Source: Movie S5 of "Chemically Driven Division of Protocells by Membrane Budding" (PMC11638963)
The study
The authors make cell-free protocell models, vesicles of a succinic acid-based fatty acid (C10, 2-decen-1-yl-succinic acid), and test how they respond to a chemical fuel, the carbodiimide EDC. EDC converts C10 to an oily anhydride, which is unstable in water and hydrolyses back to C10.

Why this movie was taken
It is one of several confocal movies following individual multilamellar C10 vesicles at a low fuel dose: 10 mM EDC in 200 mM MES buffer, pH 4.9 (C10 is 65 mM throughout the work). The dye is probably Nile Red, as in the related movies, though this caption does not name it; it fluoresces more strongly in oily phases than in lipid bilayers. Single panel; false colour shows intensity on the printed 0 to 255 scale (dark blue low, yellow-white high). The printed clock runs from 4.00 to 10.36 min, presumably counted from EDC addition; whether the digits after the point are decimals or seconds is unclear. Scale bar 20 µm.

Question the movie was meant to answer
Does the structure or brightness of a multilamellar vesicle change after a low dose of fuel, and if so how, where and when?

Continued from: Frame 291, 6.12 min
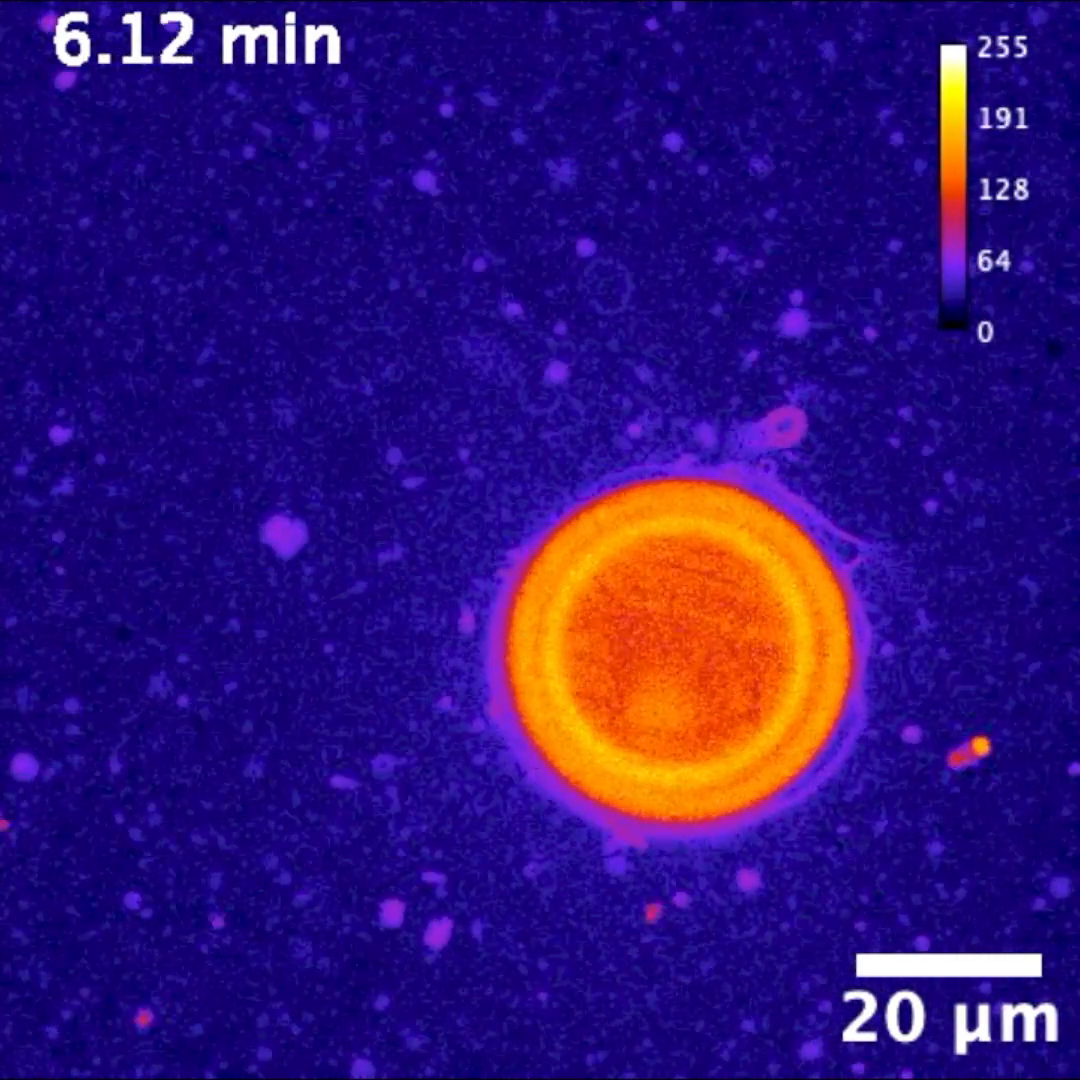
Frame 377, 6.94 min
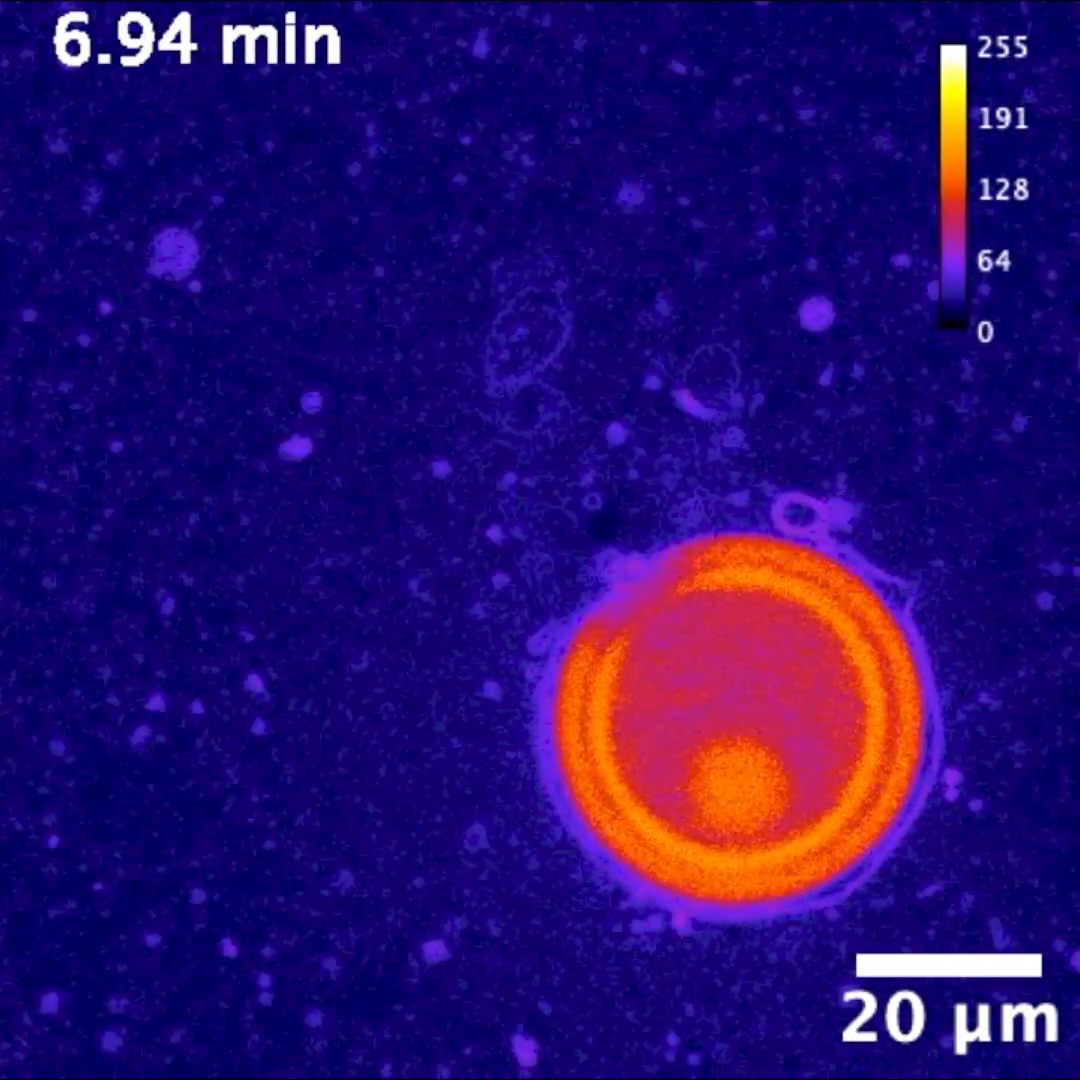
The vesicle proves to be a ball within a shell: a compact, dye-rich inner body lies against one side of a cavity enclosed by the outer lamellae. As the section widens to about 50 µm near 6.36 min, the inner body reaches 27 µm and a thin membrane arcs over it. It is absent from sections of 38 µm and narrower near 6.5 min, then returns at 10 to 12 µm in 40 µm sections. So the missing core had left the section, and these width changes are not swelling.

The gap keeps dimming more than the shell: in 40 to 41 µm sections it loses about 21% of its signal between 6.15 and 6.97 min, the shell about 14%. Hydration or hydrolysis of oil confined to the gap fits this better than bleaching or depth, which would affect both alike.

Two round vesicles, 7 to 8 µm wide, come into view beside the wall within about 3 s near 6.2 min, with a faint field of thin-walled vesicles and fragments. None is seen budding, so they may have drifted in or been released earlier. One of the round vesicles sits against the wall; in deeper sections both shell layers and the gap fade beneath the same spot over about 12 µm. Shadowing by this vesicle is the simplest explanation, though local thinning is possible.

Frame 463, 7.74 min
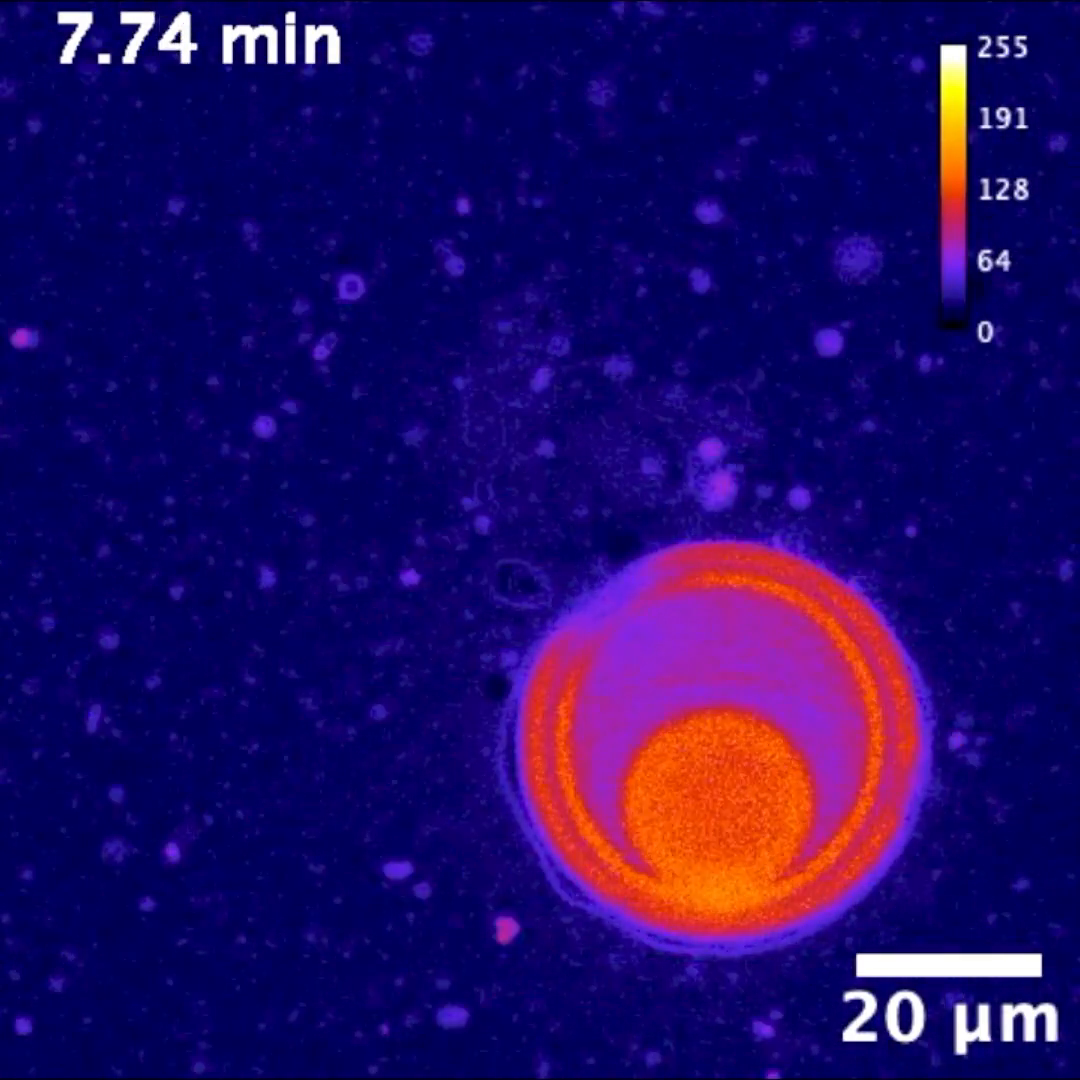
The vesicle's gap goes on losing dye while the section hardly changes. At a steady 40 to 41 µm width, gap signal falls by about 20% from 6.94 to 7.65 min and shell signal by about 13%, while the inner body stays nearly constant. Depth cannot explain this, and bleaching should not spare the inner body. Water separating the gap's sparse lamellae, seen as faint arcs, or anhydride there hydrolysing to C10 remains plausible.

The inner body sits eccentrically and meets the wall by the end: its outline merges with the innermost bright ring, and dye signal is strongest at the contact. Two stacks of lamellae may be pressed together or joined there, though optical blur could fill a thin gap. Its profile widens from about 11 to 15 µm at the steady width, which suggests it is shifting within the shell, or the vesicle turning, rather than growing. Near 7.7 min the section narrows to 36 µm and then widens to 44 µm, where the inner body spans 20 µm.

The shell's weak zone persists in the deeper sections. In the brief 36 µm section the round neighbour reappears on the wall at the same place, where the shell looks nearly complete, so shadowing from a shallower level is likelier than thinning. No contents visibly escape.

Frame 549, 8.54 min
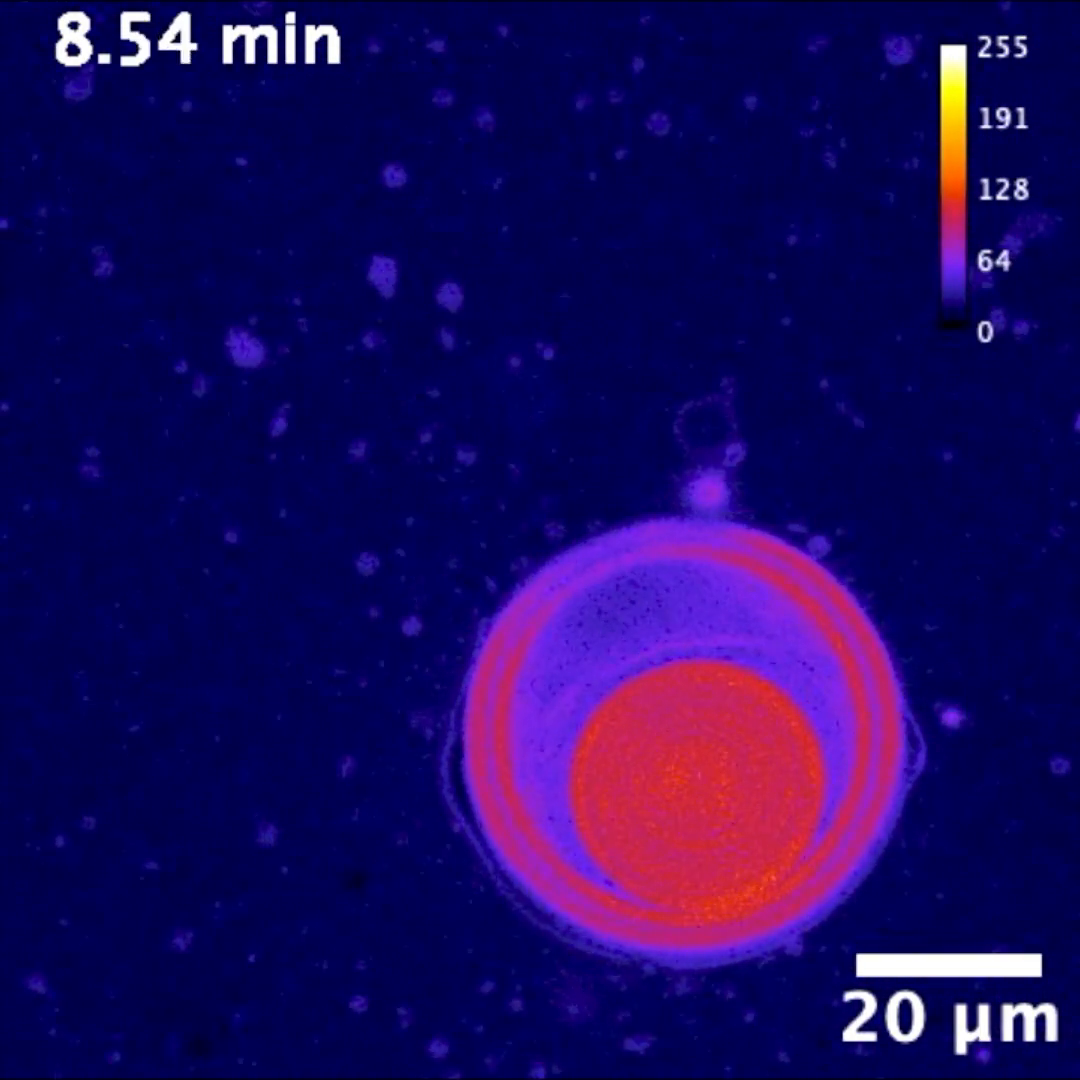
The vesicle keeps its ball-within-shell architecture, and most of its apparent size change reverses. The inner body spans 20 µm, widens to 28, dwindles to a 5 µm patch and returns to about 28, in step with vesicle widths of 44, 50, 35 and 48 µm. That is an intact sphere sampled at different depths.

Brightness does not fully recover. Between matched 44 µm sections the shell and inner body each lose roughly a tenth of their signal in about 0.6 min, and the gap loses more than a fifth; 48 µm sections show the same pattern. A slow decline shared by shell and inner body could be bleaching or a general loss of oil-rich, dye-bright material. The extra fall in the gap needs something local, such as water pooling, loosened lamellae or faster hydrolysis there. A thin membrane still arcs over the inner body.

Two neighbours must be told apart. A 7 µm vesicle sits on the wall at the weak zone and is seen only in narrow, shallow sections, where the shell looks continuous; it probably shadows the layers beneath it. A second, about 8 µm wide, appears in wide sections a little farther round and clear of the shell.

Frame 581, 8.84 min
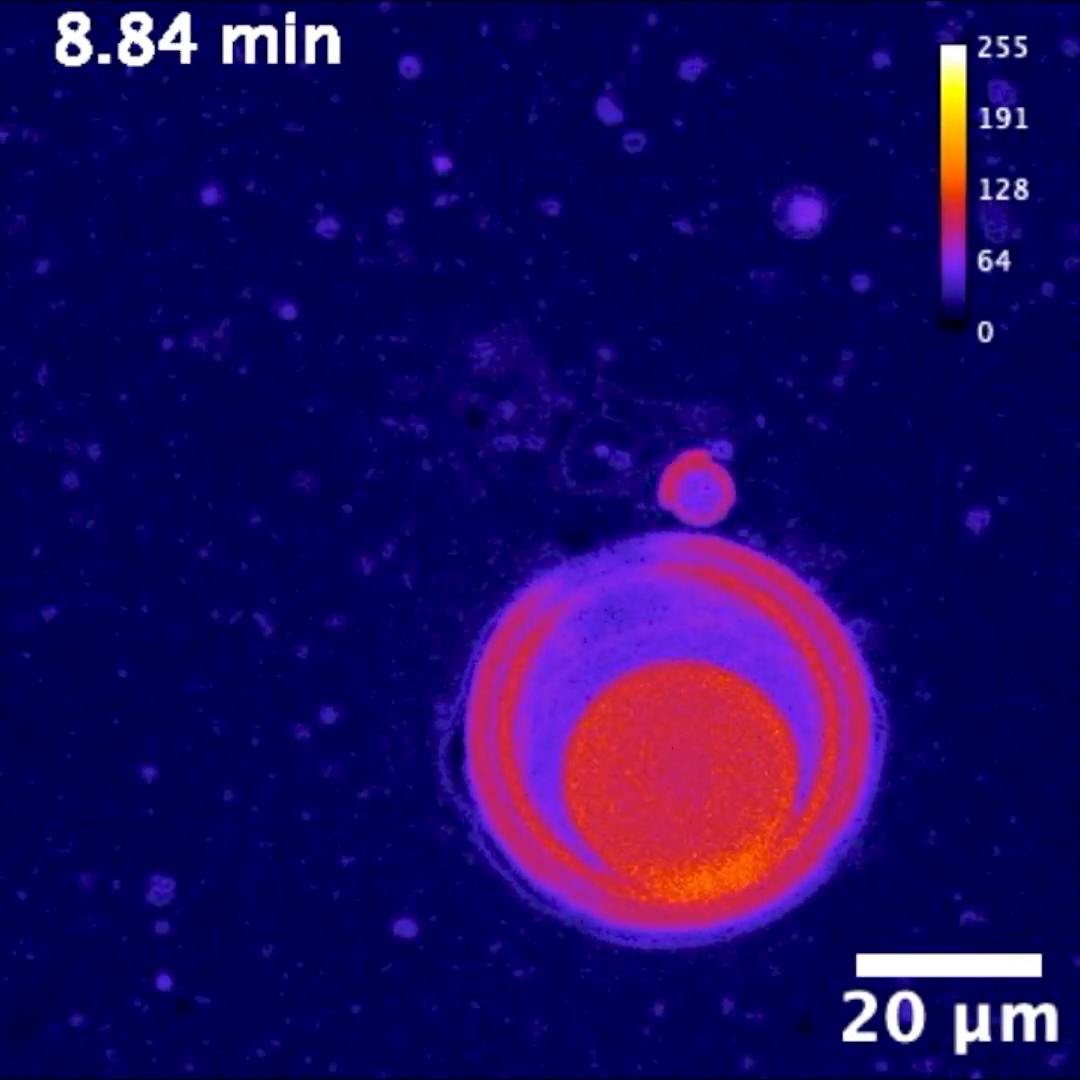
The vesicle holds its ball-within-shell form at a nearly constant 48 µm width until about 8.72 min, while all its layers dim slightly and the gap most, by about a tenth. Then the section abruptly narrows to about 42 to 44 µm, the inner body with it, and the contact with the wall becomes brighter than before. Widths and brightness changing together suggest a new depth through unevenly packed lamellae. A fresh burst of anhydride is unlikely, though some local oil enrichment cannot be excluded.

The gap also brightens after this shift and shows faint concentric arcs, so its membranes are probably sparse rather than absent. This brightening comes with depth: compared with a section of the same 44 µm width half a minute earlier, the gap is about 12% dimmer and shell and inner body about 8% dimmer. The slow, uneven decline therefore continues.

The free neighbour, which lies clear of the shell, sharpens into an 8 µm ring. The shell's dim zone lies to one side of it, where the other, wall-bound neighbour sat in earlier shallow sections. That vesicle is out of this section, so it can still shadow the shell; local thinning remains possible. The slack outer membrane persists, and no contents visibly escape.

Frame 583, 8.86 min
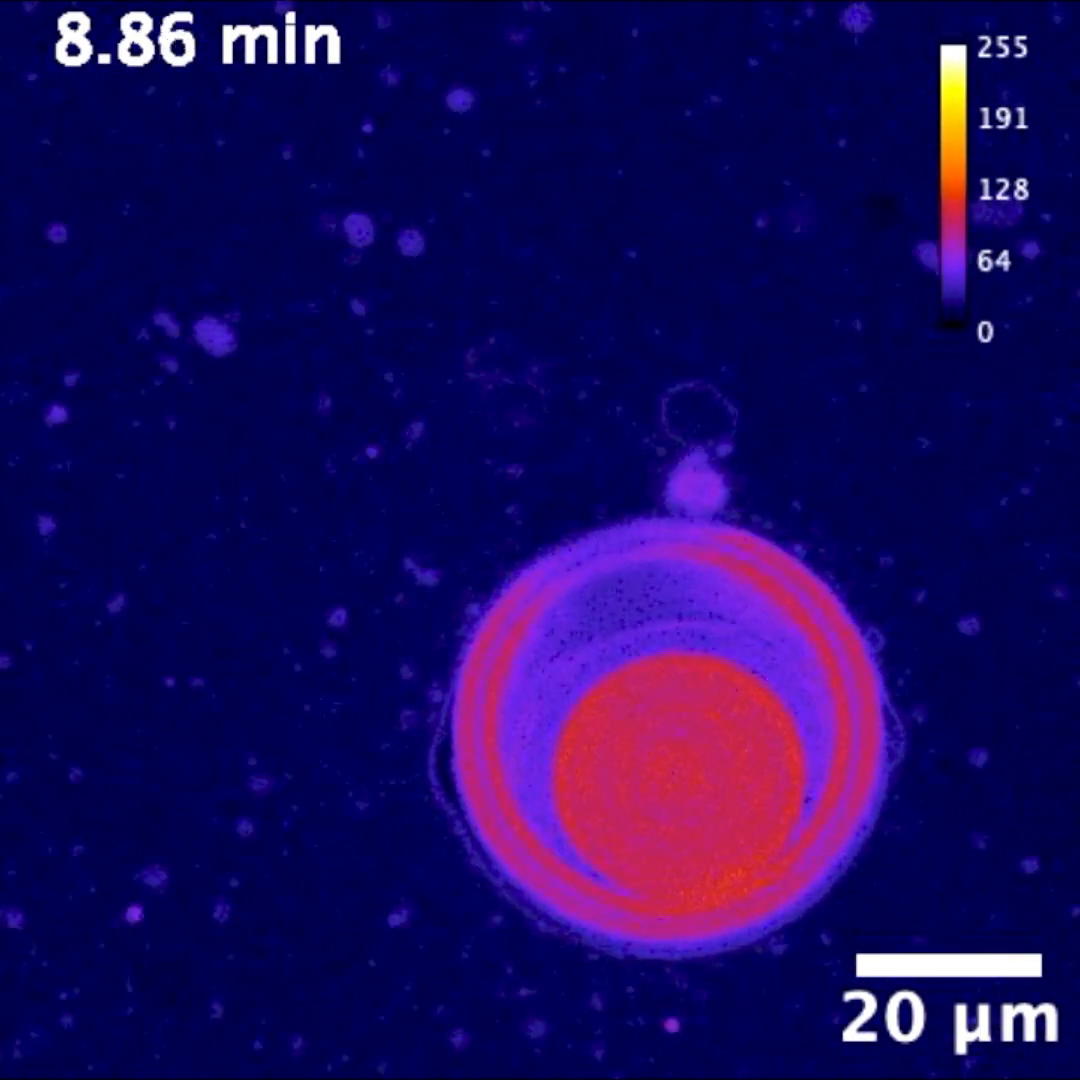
The vesicle keeps its ball-within-shell form and returns almost exactly to its state before 8.72 min: shell about 47 µm wide, inner body about 27 µm, contact only slightly brighter than the rest. The clock digits pass 59, so they are decimals and this took about 1 s. Real growth from 44 µm would need roughly 20% more volume in that time, far too fast for water crossing so many bilayers. A section 2 to 3 µm nearer the equator explains both widths and the defocused neighbour, so the bright contact reflects uneven packing or oil at one depth, not a burst of anhydride that then hydrolysed.

Faint concentric rings now show in the inner body, supporting nested lamellae rather than a solid oil drop. The gap darkens again, with one membrane arcing through it.

Both shell layers can be traced dimly through the weak zone, so the shell is not open there; it is either thinner or shadowed by the wall-bound vesicle at a shallower level. Beyond the free neighbour, a faint 8 µm loop appears, probably a thin vesicle or outer membrane entering focus.

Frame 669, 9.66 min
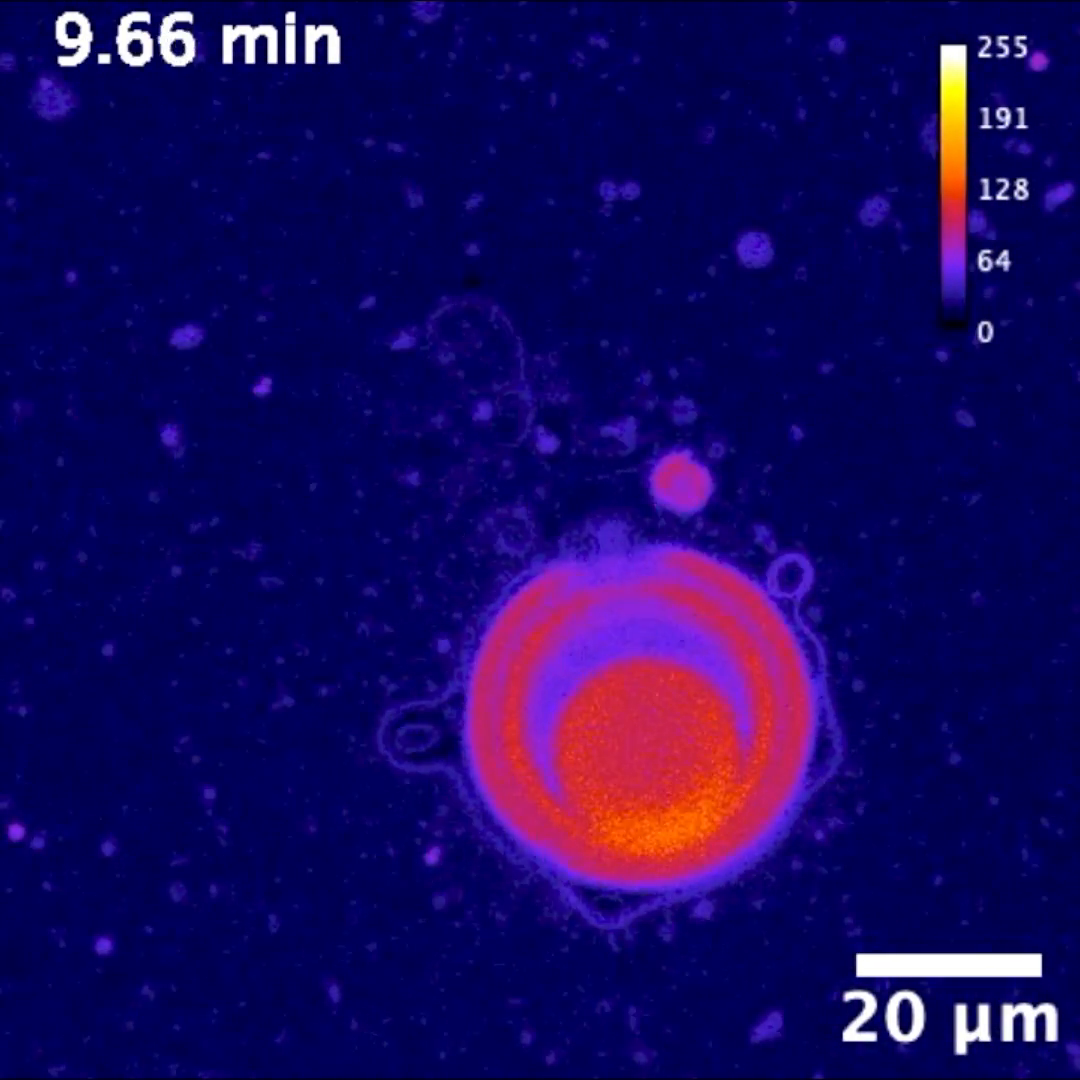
The vesicle keeps its ball-within-shell architecture, but dims while its size holds. From 8.94 to about 9.45 min the shell stays 49 µm wide and the inner body 28 µm; over this time the shell loses about 6% of its signal, the inner body about a tenth and the gap about 15%. Focus cannot have moved far at constant width, so the fading is probably real. Bleaching could account for the shared part, while the larger loss in the gap again points to hydration or hydrolysis there.

A thin dim crescent then separates inner body from wall, so the two are not joined at this depth. By 9.66 min the section has narrowed to about 37 µm and the inner body to 20 to 21 µm; both merge at a very bright contact. This is probably a shallower section through closely pressed lamellae, since surrounding vesicles brighten too, rather than new anhydride.

Spare outer membrane is still plentiful: a finger encloses a 4 µm loop, another loop sits on a stalk, and a pointed fold persists. The 7 to 8 µm vesicle now in focus is the free neighbour. A fuzzy outline at the weak zone is probably the wall-bound one coming into focus, which keeps shadowing a likely cause of the dimness; no outflow is visible.

